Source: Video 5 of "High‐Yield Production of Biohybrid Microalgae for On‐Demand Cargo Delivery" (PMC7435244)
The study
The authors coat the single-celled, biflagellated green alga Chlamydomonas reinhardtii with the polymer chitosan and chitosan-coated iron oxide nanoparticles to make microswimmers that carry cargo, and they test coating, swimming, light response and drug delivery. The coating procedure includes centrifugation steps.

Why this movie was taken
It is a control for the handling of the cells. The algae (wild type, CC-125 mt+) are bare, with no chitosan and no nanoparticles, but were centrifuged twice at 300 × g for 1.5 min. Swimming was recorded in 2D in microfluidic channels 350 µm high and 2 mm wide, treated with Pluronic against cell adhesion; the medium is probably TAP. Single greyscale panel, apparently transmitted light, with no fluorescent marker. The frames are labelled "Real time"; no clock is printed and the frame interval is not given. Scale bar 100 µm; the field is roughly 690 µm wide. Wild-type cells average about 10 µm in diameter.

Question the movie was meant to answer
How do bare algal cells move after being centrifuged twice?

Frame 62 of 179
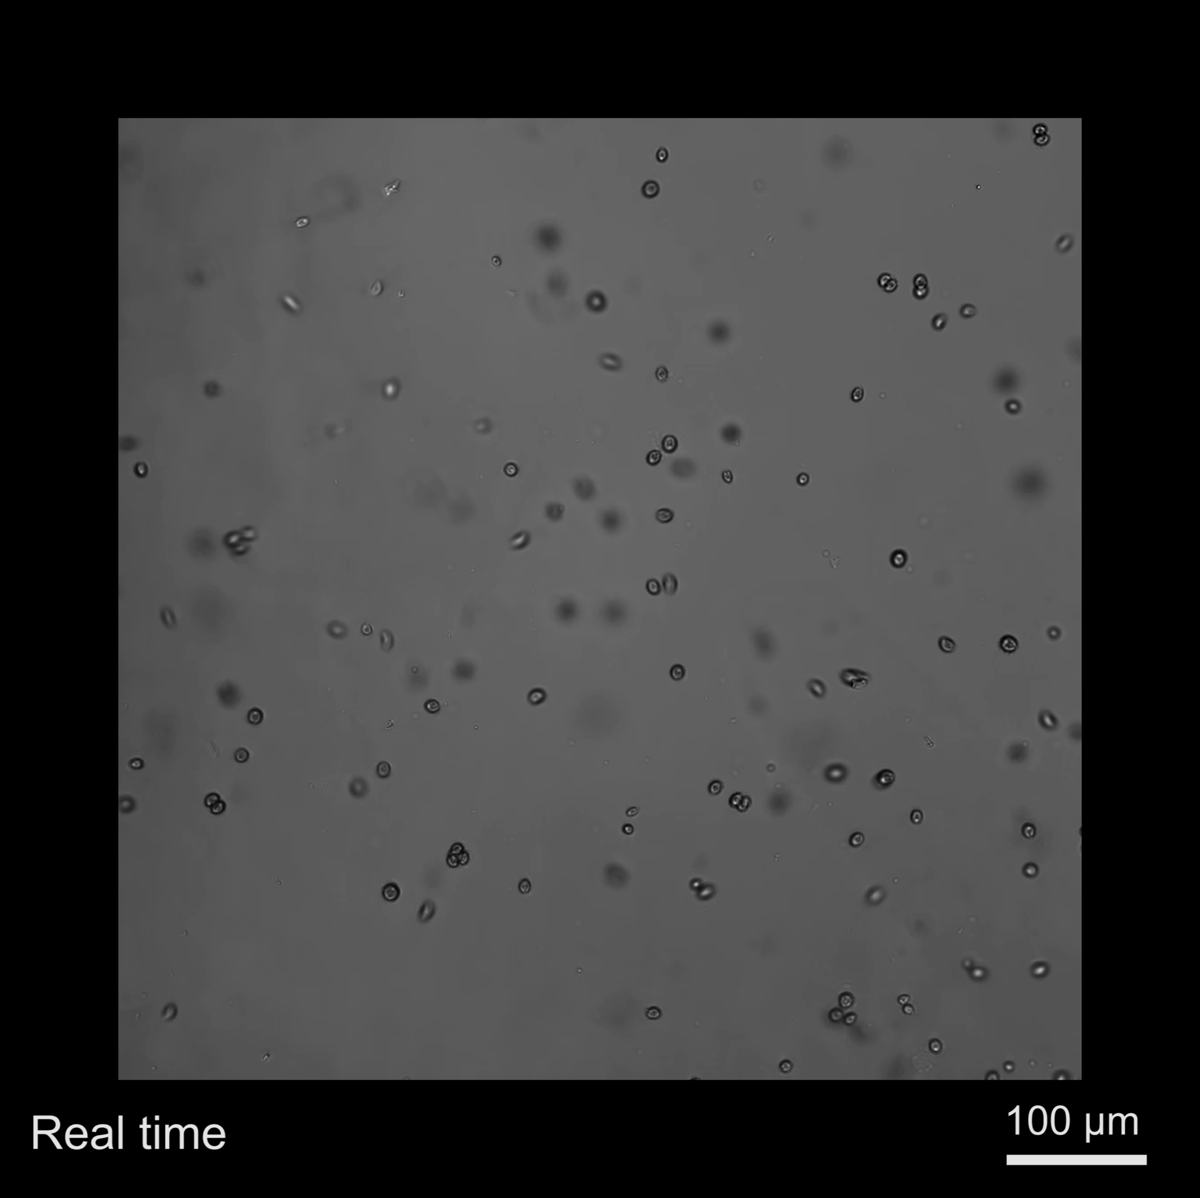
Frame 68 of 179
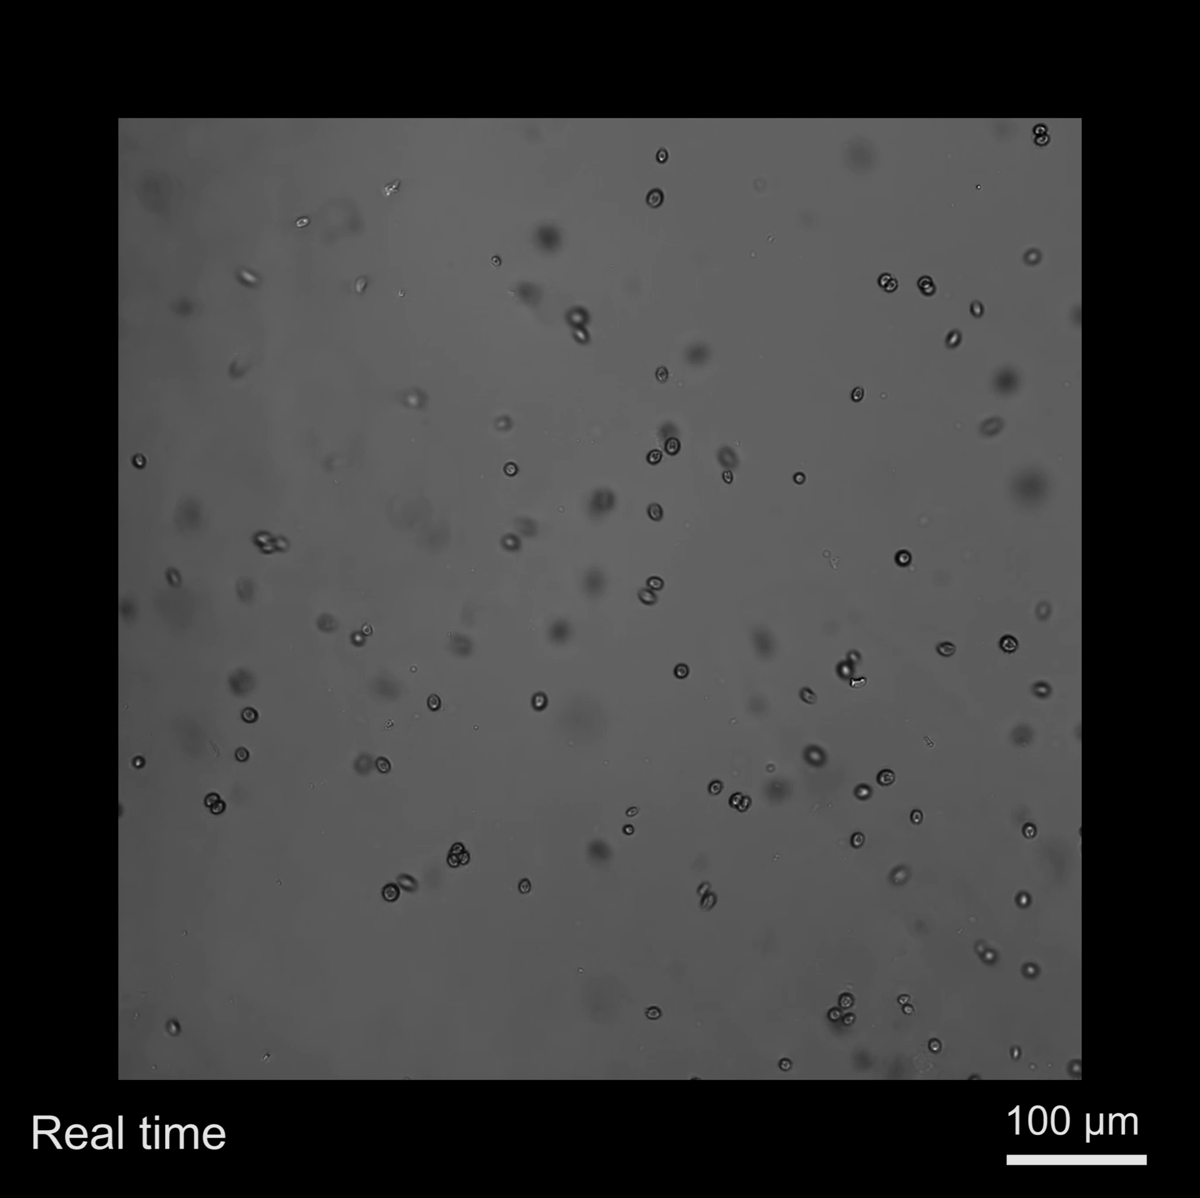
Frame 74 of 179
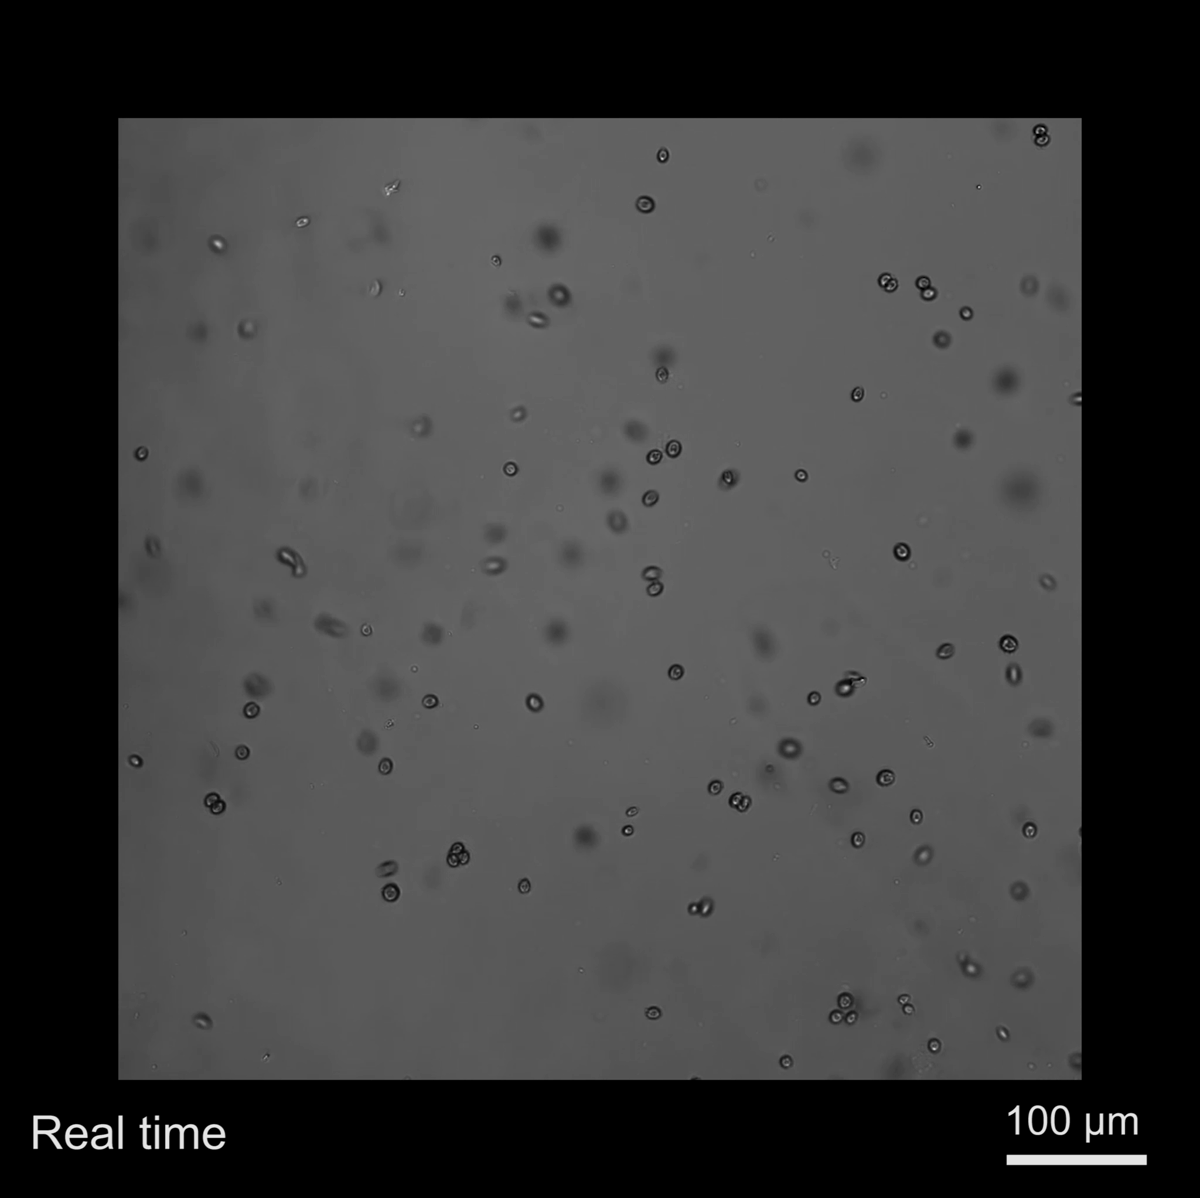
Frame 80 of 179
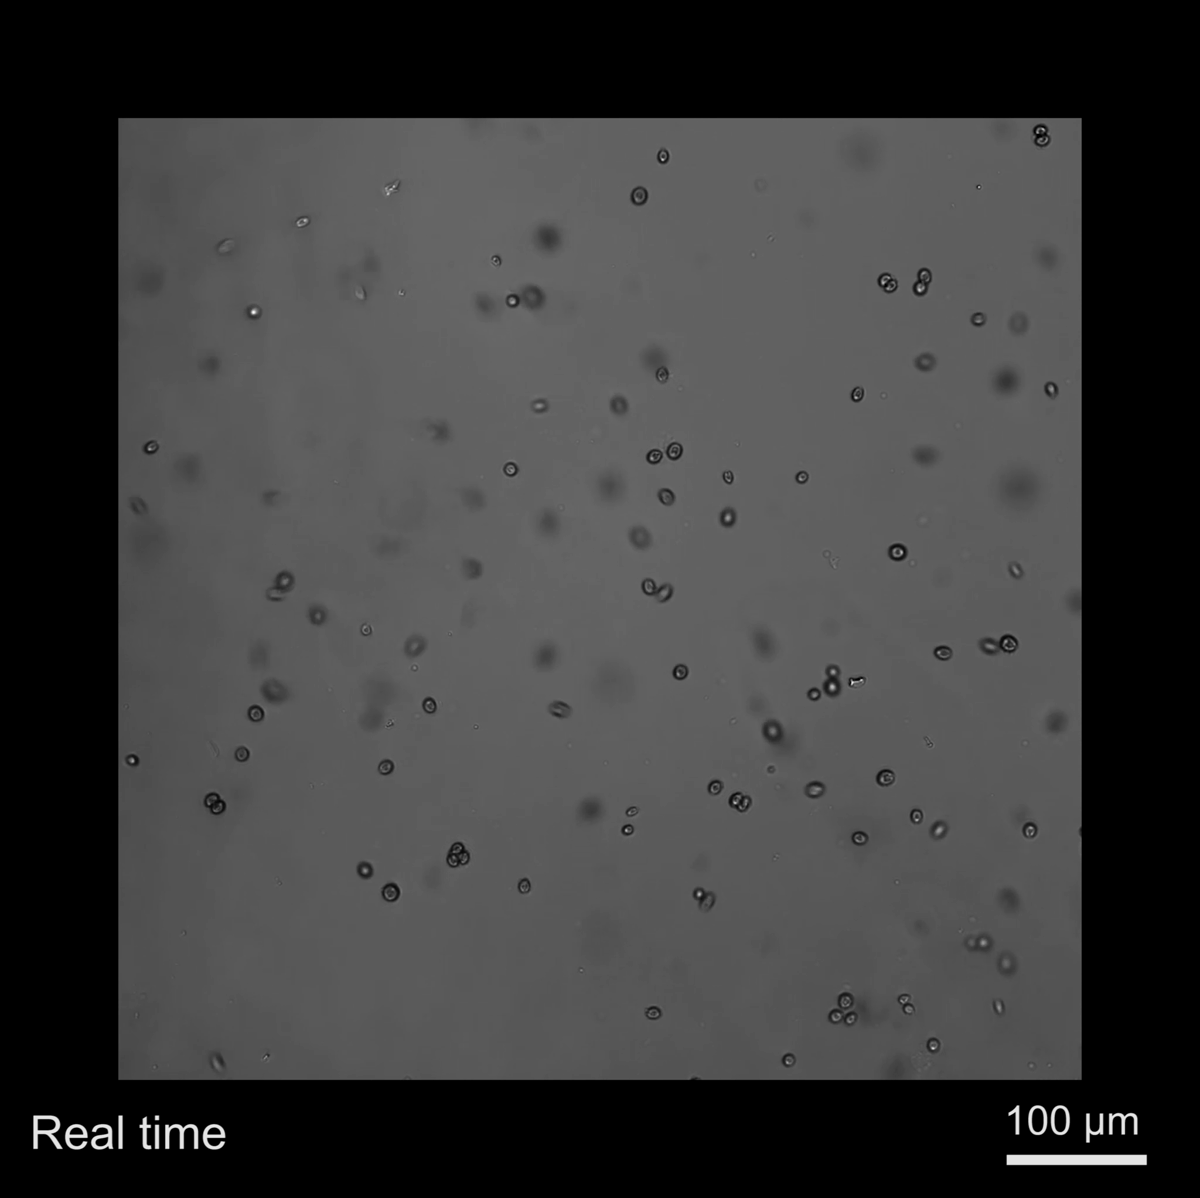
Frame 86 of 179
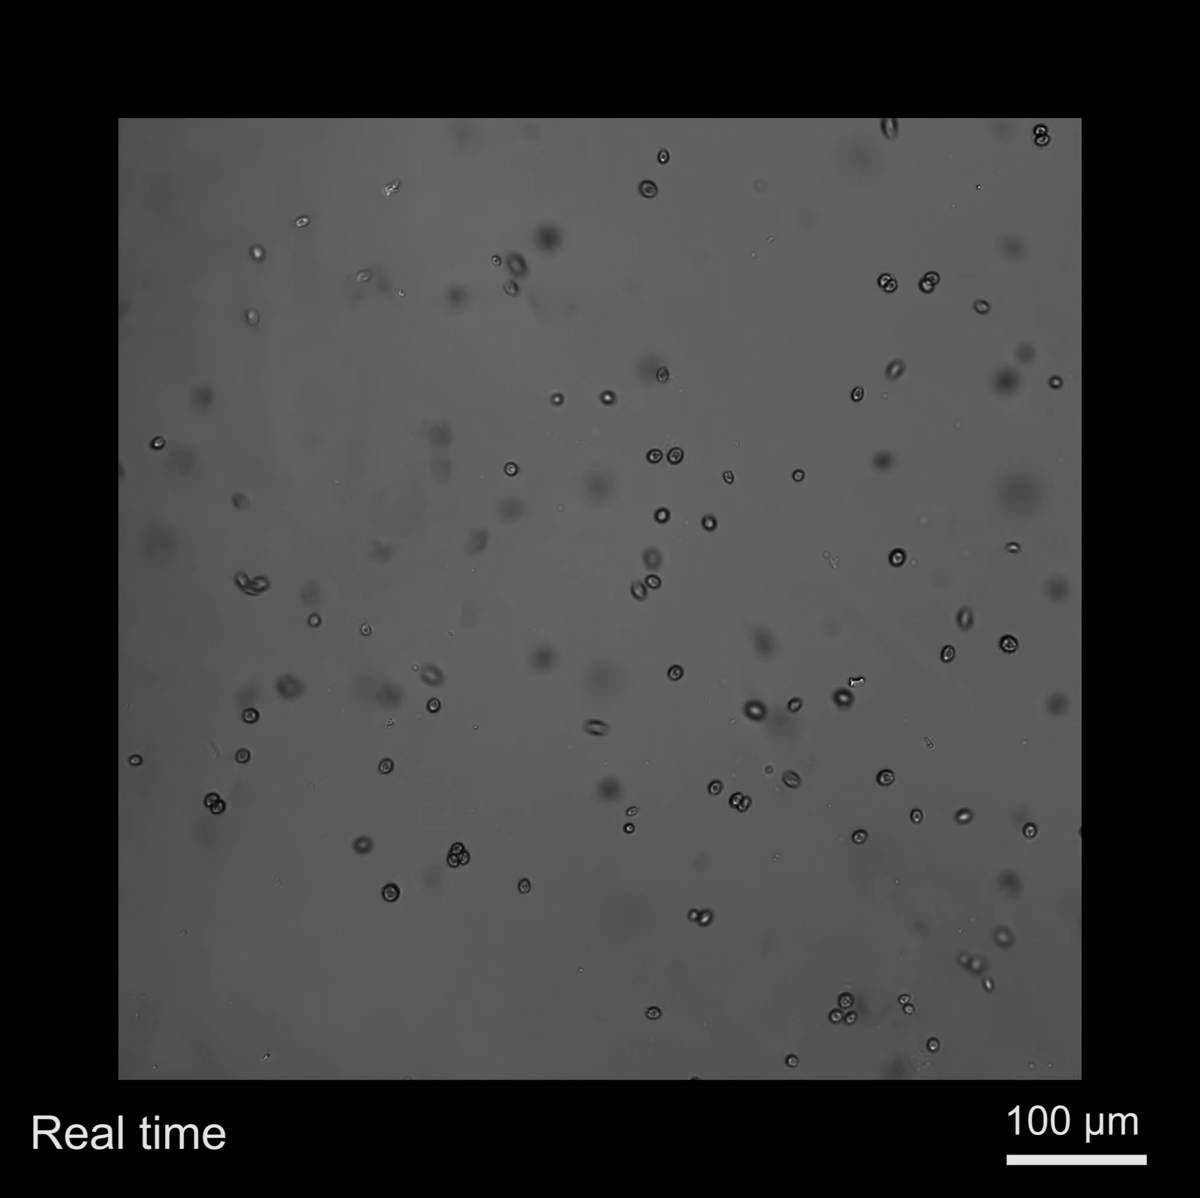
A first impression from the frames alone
A 'still' cell seems to wobble periodically, as if swimming end-on against a wall. Seen: the cell keeps a round, dark-rimmed, bright-centred outline and its net drift stays under about 10 µm. Read by eye across the close-ups, it rises and falls by about 5 µm p-p, with extremes roughly every 19-20 file frames (low near 90, 111, 130, 150 and 169; high near 78, 118, 137, 157 and 176). It also shifts a little sideways. Brownian motion of a 10 µm body would be much smaller and not periodic. Inference: the flagella are beating while the long axis points along the depth, so the cell precesses against a wall and a 2D tracker would call it immotile. If the file plays at 30 frames per second (unproven), the wobble is about 1.5 Hz, within the 1-2 Hz axial spin cited in the summary. Some of the 40-60% 'still' cells may therefore be powered. The notes do not describe this cell.

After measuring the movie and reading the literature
Some "still" algae are turning in place
In one movie of centrifuged algae, 11 of 41 trackable objects that stay put, including the cell singled out, circle or wobble about once to four times a second; the turning is seen, but flagella are not, so what drives it is inferred.

What cannot be tested comes first: flagella, depth and wall contact are not visible in this movie, so the mechanism is inference. The effect of centrifugation is also untested, with one movie per condition and weak recovery in the comparison movies.

What is seen is firm. The cell at (898,558) moves about a slowly drifting centre with a period of 20 file frames and 5-7 µm peak to peak, close to the reader's turning points. The spectral peak holds 46% of the power; 500 shuffled walks reach at most 25%. Debris and several still cells do not follow it. If the file plays at 30 frames per second, which swimmer speeds support but do not prove, the rate is 1.5 Hz.

The body turns too. Its pattern rotates more than one turn by frame 110, then rocks back and forth. Brightness, area and elongation cycle with the bobbing, and the outline is round when the long axis seems to jump. A body tipping through the line of sight would look like this. But the rocking, and an opposite-signed spectral peak in the second half, rule out a simple steady spin.

The cell has company: 11 of 41 distinct near-still objects pass the test, where shuffled tracks give 0.5 on average and never more than 3. One is a pair and one is weak by eye. Of the 9 clear single cells, 7 go counter-clockwise and 2 clockwise. So some 'still' cells in this movie are very probably powered.

The reader's end-on intact swimmer fits the target's 1.5 Hz, since intact cells roll at 1-2 Hz. Cells with one flagellum also circle in place, at 1.16 µm and 3.6 Hz after shear and 4.3 Hz in uni1 mutants, which suits the faster neighbours. Two clockwise cells of nine fit the mutant's 2 of 46 poorly. I give one or unequal flagella 45% for the target, end-on swimming 37%, tethering 11%.

Movies S1 and S2 gave no clear rotators among 91 and 19 near-still tracks. Pasted-in rotators were called 16 and 19 times of 50, target-like ones only 3 of 20. S2 cells were also centrifuged, which speaks mildly against centrifugation as the cause.

The passages and figures read report no rotating or still cells. The nearest paper, PMC9695637, already describes the behaviour. What remains new is a count in one sample.

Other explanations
(1) The reader's idea, an intact two-flagella cell pointing along depth at a wall: about 37% for the target. For: 1.5 Hz lies in the 1-2 Hz roll; low aspect with a near end-on view once per turn. Against: wall contact and flagella unseen; texture rocks after 110; neighbours at 3-4 Hz exceed that roll.
(2) A cell held by a flagellum or debris and pulled round: about 11%. Rocking fits; Pluronic and the 10 µm drift argue against a fixed tether.
(3) Passive motion, flow or passing swimmers: about 6%. Shuffled-step null exceeded; neighbours are still or have other periods.
(4) Stage jitter, repeated frames, codec: under 1%.

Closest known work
Nearest: PMC9695637 (opened). Wild-type-derived C. reinhardtii stirred mechanically; rotating cells increase, attributed to loss of one flagellum; orbit 1.16 µm, 22.75 rad/s. Same: orbiting in place, similar radius and rate for some cells. Differs: stir bar; our target is slower and wider.
PMC12053360 (opened): uni1 turns in place, 44/46 counter-clockwise, 4.3 Hz. Differs: mutant, flagellum seen.
PMC7617974 (opened): intact cells roll at 1-2 Hz. Same rate as the target; differs: free or pipette-held cells.
Left as new: only a count of rotators (11 of 41) among near-still cells in one centrifuged, unstirred sample. Searches found no such count, but cover open titles and abstracts only.

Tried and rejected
Stage jitter; repeated frames (removed); random walk; flagella by contrast stretch (only halo and compression blocks); steady in-plane spin of the target. Long-track linking missed cells in crowded movies, so shorter windows and spike-ins were used. In a check the row 'c677' picked up a different blurred object; that cell's figures come from checks. My first report said a quarter of cells without giving a false-call rate or merging broken tracks; a check does both.

